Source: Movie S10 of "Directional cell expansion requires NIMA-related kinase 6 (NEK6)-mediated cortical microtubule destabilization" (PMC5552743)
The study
The authors examine what NIMA-related kinase 6 (NEK6) does to cortical microtubules, the arrays under the plasma membrane that guide the direction of cell growth, in Arabidopsis thaliana seedlings, using a mutant, overexpression and live imaging.

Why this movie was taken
It follows NEK6 and microtubules together in a living epidermal cell of a 4-day-old seedling (hypocotyl or cotyledon; not stated which for this movie) expressing NEK6-GFP and the microtubule marker mCherry-TUB6. The authors were interested in microtubules that come away from the cell cortex, and chose one for this movie. Spinning-disk confocal, one image every 3 s; printed clock 0 to 57 s. Three panels: left, NEK6 (grey); middle, microtubules (grey); right, merge (labelled "Marge"), NEK6 magenta and microtubules green. Overlays added by the authors in the merge: a white line tracing the chosen microtubule and a yellow arrowhead at one of its ends. They are not in every frame. Scale bar 5 µm.

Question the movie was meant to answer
Where is NEK6 relative to the chosen microtubule and its ends, and how do both change over time?

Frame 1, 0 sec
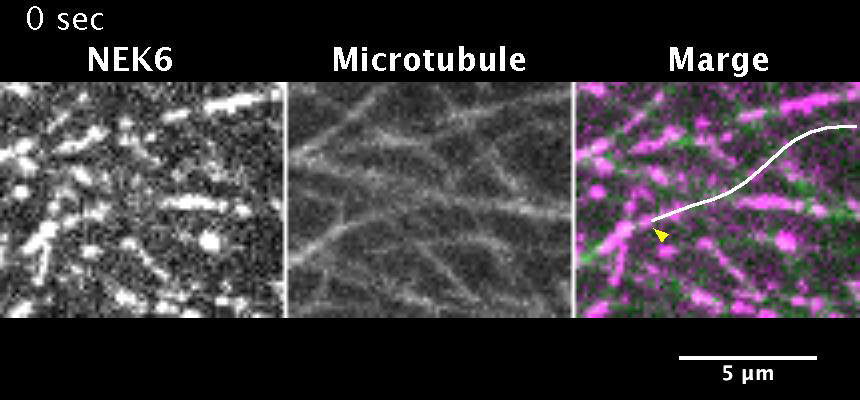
The cortical array of this epidermal cell consists of microtubules held against the inside of the plasma membrane, where in plant cells they guide cellulose deposition and so the direction of growth. Each microtubule normally grows and shrinks at its plus end, while its minus end, once freed from its nucleation site, tends to lose subunits slowly. Lateral attachment keeps the polymer at the cortex, and a stretch that loses this attachment can bend or swing away. NEK6 is a kinase that other work links to tubulin phosphorylation and microtubule destabilisation. The movie asks whether it marks the chosen microtubule, and where, as that microtubule detaches.

At the start the array is intact, with mCherry-TUB6 showing long, crossing microtubules at several angles. NEK6 does not coat them evenly: it gathers in discrete spots and short streaks, many aligned with microtubules, which suggests local clusters on the lattice. The traced microtubule follows a gently S-shaped course for about 8 µm and leaves the field, so only its marked end can be judged. A short NEK6 streak lies at or beside that end, with only weak signal along much of the rest. Neighbouring filaments are close, so this streak may not belong to it alone, and one frame cannot give the end's polarity or show detachment.

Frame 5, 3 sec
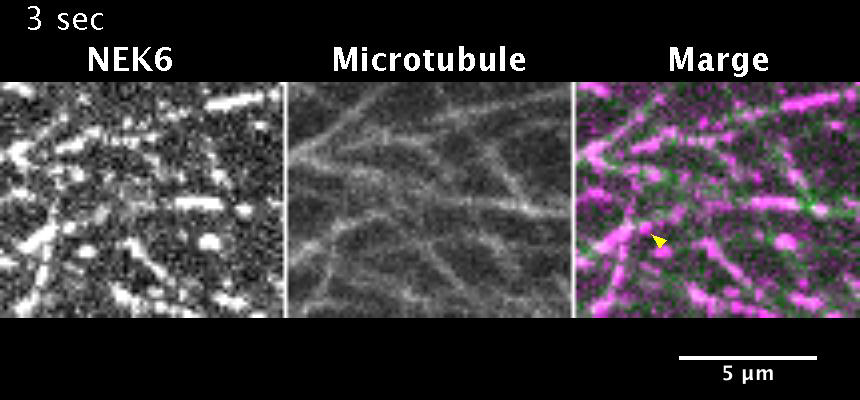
NEK6 is redistributing along the chosen microtubule within seconds, while the polymer itself shows little clear change. At 0 s the kinase formed a nearly continuous short streak beside the marked end. It now appears as a compact spot at that end, with a fainter patch roughly a micrometre behind it along the filament's path. This fits NEK6 clusters binding and leaving the lattice, or sliding and condensing, but two images 3 s apart cannot separate these. A spot at the end would place the kinase where tubulin is gained or lost, though it still lies close to a heavily labelled neighbour.

The marked end has shifted by only about 0.2 µm, too little to call growth, shortening or detachment. Elsewhere, the longest NEK6 streaks and the large round cluster persist, while smaller spots rearrange and beads become clearer on a crossing microtubule. That suggests stable and short-lived populations, although a slight focus change could contribute.

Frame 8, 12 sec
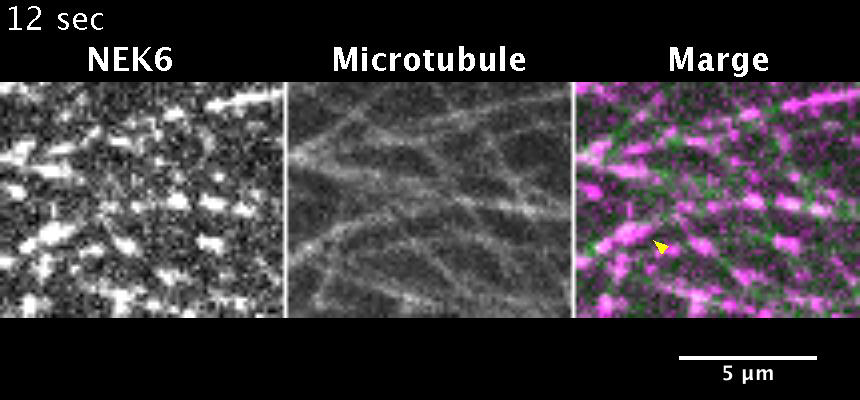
NEK6 stays at the marked end of the chosen microtubule, but its cluster there is remodelled. The compact spot seen at 3 s lengthens into a short arm along the filament, meets the heavily labelled neighbour by 6 s, and is part of one elongated cluster by 12 s. Spreading along the lattice, new binding, or the end moving onto its neighbour could each explain this, so the signal can no longer be assigned to the chosen microtubule alone. Farther along its path, NEK6 remains faint and patchy.

The end has moved only a few tenths of a micrometre, back and forth, so there is no sustained growth, shortening or visible detachment. It may be paused, possibly held by its neighbour.

Elsewhere, NEK6 breaks up while its tracks remain: a long streak splits into two spots by 9 s, and labelling along a steep microtubule thins. Not all long streaks are therefore stable, as I suggested earlier. Redistribution of the kinase probably does not require loss of the polymer beneath it.

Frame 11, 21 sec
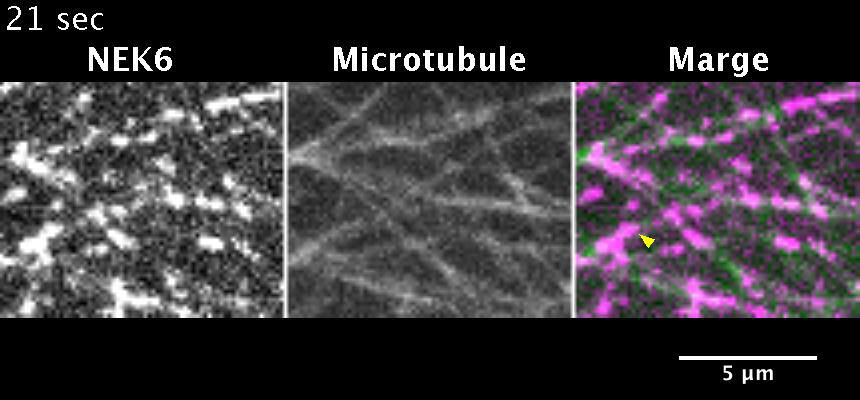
The marked end of the chosen microtubule stays beside NEK6 and its heavily labelled neighbour, still without clear growth or shortening. It shifts by about half a micrometre toward that neighbour, mostly between 18 and 21 s, but this step is no larger than its earlier back-and-forth movements and leaves it on the traced path. A paused end held in a bundle fits; the far, curved part of the traced path also keeps its tubulin through 21 s, so the microtubule as a whole has not visibly left its course.

The NEK6 cluster at the end becomes branched by 18 s, probably because it spans several microtubules. A separate NEK6 patch behind the end briefly meets an adjacent streak, then is distinct again.

The array around it remodels. A steep microtubule near the marked end has almost faded from view by 21 s, its NEK6 fading with it, and the arching neighbour loses contrast along its middle. Depolymerisation or movement out of the focal plane could do this. Near that middle stretch, diffuse NEK6 gives way to distinct spots, consistent with reclustering or a moving filament.

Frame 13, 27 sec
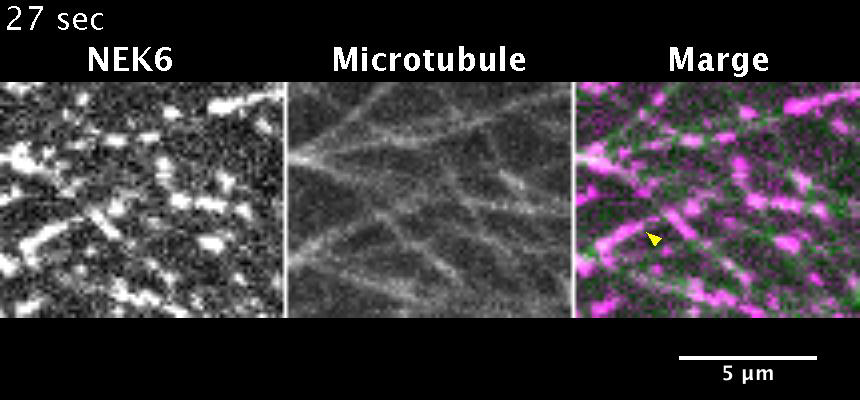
The chosen microtubule's surroundings change abruptly while its marked end stays put. Between 21 and 24 s tubulin is largely lost from the far, curved part of the traced path, although nearby filaments stay as clear, so a general focus change is unlikely. That stretch may have bent away from the cortex, shifted or depolymerised. Over the same step the arching neighbour stops curving onto the next filament and shows a straighter course along the chosen microtubule's path. The two probably lie together there, so the neighbour's middle may partly be the chosen microtubule itself. Its contrast returns over several micrometres within 3 s, too fast for normal growth (about 7 µm/min at plus ends in Arabidopsis cotyledon cells, PMC5443160), so its earlier fading was more likely movement or local focus.

The marked end shifts about 0.4 µm back along its path from 24 to 27 s, within its earlier jitter, so shortening is not shown.

NEK6 loses its side branch by 24 s and by 27 s forms a narrow, curved streak of about 2 µm along the arching neighbour, ending near the marked end. The separate patch behind the end blurs and then sharpens into a straight rod on a crossing microtubule, consistent with clusters rebinding or sliding.

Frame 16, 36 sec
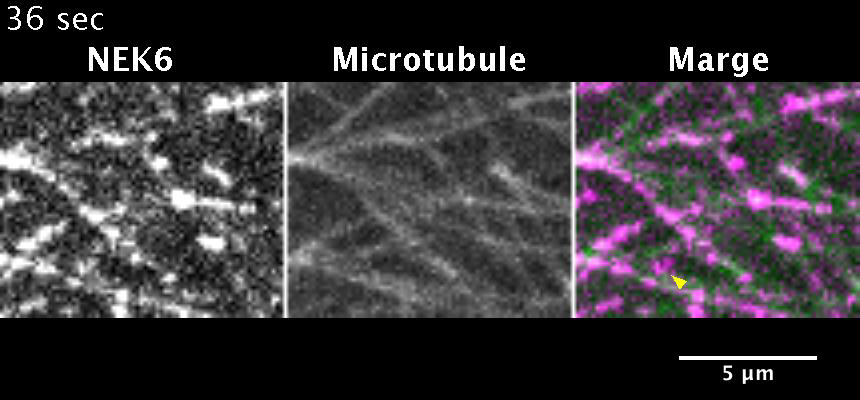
The chosen microtubule's end swings sideways off its neighbour and away from its traced path, the first clear sign that its terminal stretch has come loose. It lies on that path at 27 s, about 0.4 µm to the side at 30 s, 0.65 µm at 33 s and 1.85 µm at 36 s, with almost no net retreat along the path. Depolymerisation along a fixed track would bring the end back along the path, so this movement fits bending or swinging of a detached or weakly held stretch. Some shortening could occur at the same time; tubulin at the end is too faint to measure it.

A fainter NEK6 patch travels with the end, keeping almost the same spacing in each frame. The strong NEK6 streak does not: it shortens and breaks up on the arching neighbour, which supports its assignment there.

The neighbour's middle stretch loses most of its contrast at 33 s and only partly recovers by 36 s, while its basal part persists. Departure of the chosen microtubule from a shared track could contribute, as could a local change in height. On the crossing microtubule, the NEK6 rod becomes a longer, broken row of spots, consistent with redistribution along a persisting lattice.

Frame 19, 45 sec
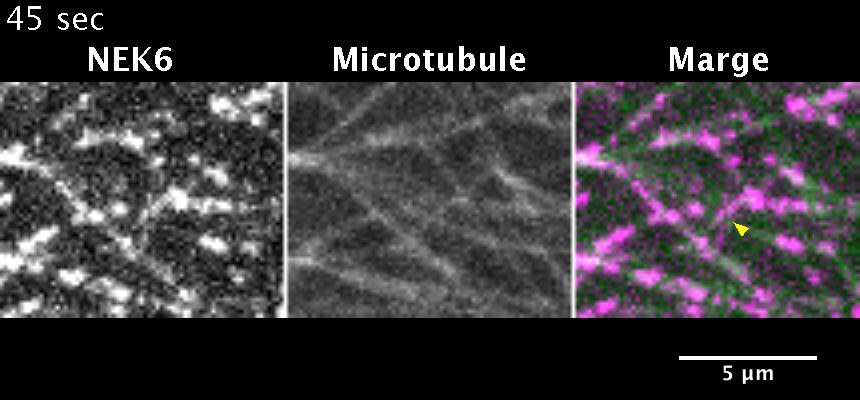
The chosen microtubule's end, still about 1.9 µm to the side of its original path, first creeps and then retreats quickly, with NEK6 beside it throughout. It moves only about 0.4 µm per 3 s until 42 s, when it reaches the crossing microtubule, then about 2.2 µm past it by 45 s. The crossing may have held the end until it released. That step, near 45 µm/min, is well above the roughly 19 µm/min measured for shrinking plus ends in Arabidopsis cotyledon cells (PMC5443160). It also brings the end about 1 µm nearer the original path, so recoil of a loose stretch probably adds to depolymerisation.

NEK6 marks the end as spots at 39 s and a short arm meeting the crossing microtubule at 42 s, with a faint streak continuing on the other side. Weak tubulin appears on both sides of the crossing at 42 s, so the polymer itself seems to run off its traced path there. By 45 s the arm below the crossing is gone from NEK6 and fainter in tubulin, and a thin, bent NEK6 streak runs from near the end to a bright cluster farther along. This supports a curved, distorted terminal stretch, although one focal plane cannot show its height.

On the crossing microtubule, NEK6 becomes nearly continuous at 39 s, then thins by 45 s while the polymer persists.

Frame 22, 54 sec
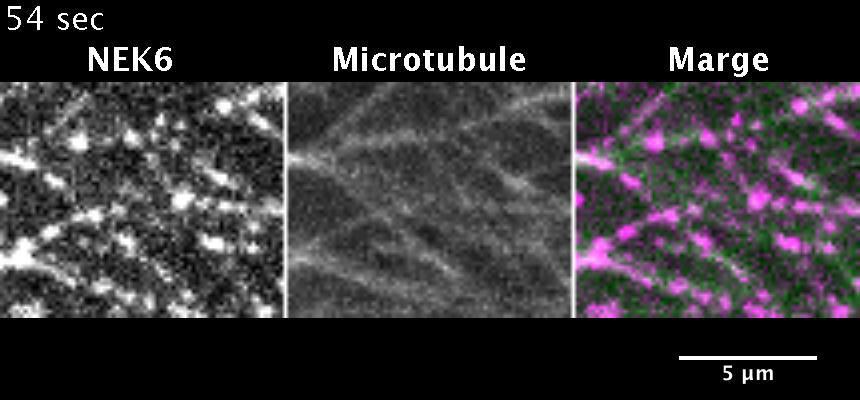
The chosen microtubule's end retreats about another 1.2 µm, reaching the bright NEK6 cluster by 48 s. This pace, near 24 µm/min, is half that of the previous step and close to rapid plus-end depolymerisation (about 19 µm/min in Arabidopsis cotyledon cells, PMC5443160), whereas minus ends there lose little more than 1 µm/min. The thin, bent NEK6 streak disappears over the same step, so the terminal stretch probably lost its tubulin and released the kinase, although straightening or leaving focus could look similar.

The cluster was already there before the end arrived, on a neighbouring filament labelled since the start, and it stays almost in place through 54 s. It therefore cannot be assigned to the chosen microtubule's tip, and NEK6 that travelled with the end may simply have merged into it. With no marker after 48 s, a stall there cannot be told from further loss.

Elsewhere, NEK6 thins on the upper crossing microtubule near where it meets the arching neighbour. On the arching neighbour itself, separate spots extend the basal streak into a row about 4 µm long by 48 s. Tubulin is weak but present along that row, so NEK6 seems to have spread or rebound along a persisting filament.

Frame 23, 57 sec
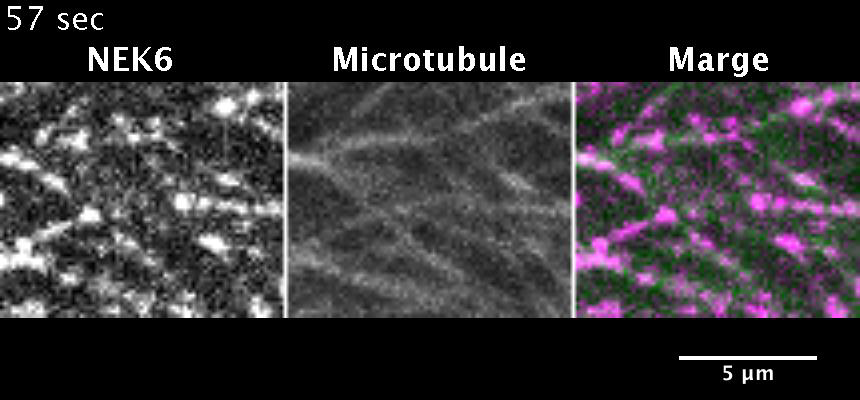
NEK6 keeps reorganising along microtubules that themselves persist, while its bright cluster where the chosen microtubule's end was last marked stays in place to within about 0.1 µm. Beyond this cluster, separate NEK6 spots now form a nearly continuous row. The row follows a filament that has carried both tubulin and NEK6 since the start, so the cluster probably sits on that filament or at a crossing, not on the chosen microtubule alone. Tubulin also appears, faintly, to join this filament to the arching neighbour across the cluster. Regrowth across several micrometres in 3 s is implausible, so if the link is real, a filament shifted or returned to focus there.

On the arching neighbour's basal part, NEK6 beads condense into a short streak and a compact spot. On the lower microtubule NEK6 loses its regular beads though tubulin remains, consistent with rapid exchange or clustering.

Overall, NEK6 accompanied the end as it swung aside and retreated, but the movie cannot show that it caused shortening or detachment.

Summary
Microtubules in this epidermal cell are held along the plasma membrane, where plant arrays normally guide cellulose deposition. NEK6 sits on them as discrete clusters, not an even coat. These clusters split, fused, beaded up or vanished within 3-6 s, often while the tubulin beneath persisted, suggesting rapid binding, release or sliding. From 0 to 27 s the chosen microtubule's marked end moved back and forth by about half a micrometre beside a heavily labelled neighbour. Tubulin on the far part of its traced path was largely lost between 21 and 24 s.

The end then moved in two ways. From 27 to 36 s it swung sideways to about 1.9 µm from its original path, with almost no retreat along that path. It crept toward a crossing microtubule until 42 s, then moved about 3.4 µm by 48 s, partly returning toward the path, and reached a NEK6 cluster. Because the route was bent, its net speed over 27-48 s is not a shrinkage rate. The last two steps, averaging about 34 µm/min, exceed the roughly 19 µm/min measured for plus ends in Arabidopsis cotyledon cells (PMC5443160) and far exceed the minus-end rate there (about 1.4 µm/min). Depolymerisation together with recoil of a loosened stretch is the likeliest reading.

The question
NEK6 lies about 0.5 µm or less from the authors' marker of the end in every marked frame, at a nearly constant spacing, and so moves with the end both sideways and in retreat. The authors may have used this signal to place the marker, so the match is not fully independent. Along the rest of the filament NEK6 is patchier and weaker. At 0-27 s much of the end signal probably belongs to the neighbour: its strong streak stayed behind when the end left. At 42-45 s NEK6 also outlines a bent course back from the end, and weak tubulin on both sides of the crossing at 42 s supports a filament off its original path. Detachment is therefore well supported, though one focal plane cannot show height. The authors describe this as the NEK6-marked shrinking end of a detached, distorted microtubule. The other end leaves the field, polarity is not directly shown, and causation is untested.

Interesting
1. NEK6 clusters reorganise on persisting microtubules, as on the crossing filament at 27-45 s and the arching neighbour by 48 s. This could mean exchange or sliding independent of polymer loss. I am fairly confident of the redistribution, but not its mechanism. Photobleaching and faster single-particle imaging, including kinase-dead NEK6, would test it.

2. The loosened end swung aside before most of its retreat, and seemed to linger near a crossing microtubule until 42 s. Losing lateral attachment may precede rapid shrinkage, and crossings may anchor loose ends. My confidence is moderate in the order and low in the role of the crossing: it is one event. Measuring many ends, with bleached marks on tubulin, would separate shortening from swinging.

3. The arching neighbour's middle stretch dimmed sharply at 33 s, as the chosen end moved off it, and partly recovered within 3-9 s. It may share its track with the chosen microtubule, or its height may vary. My confidence is moderate that a polymer remained there, and low on which. Fast z-stacks with a plasma-membrane marker would distinguish these.

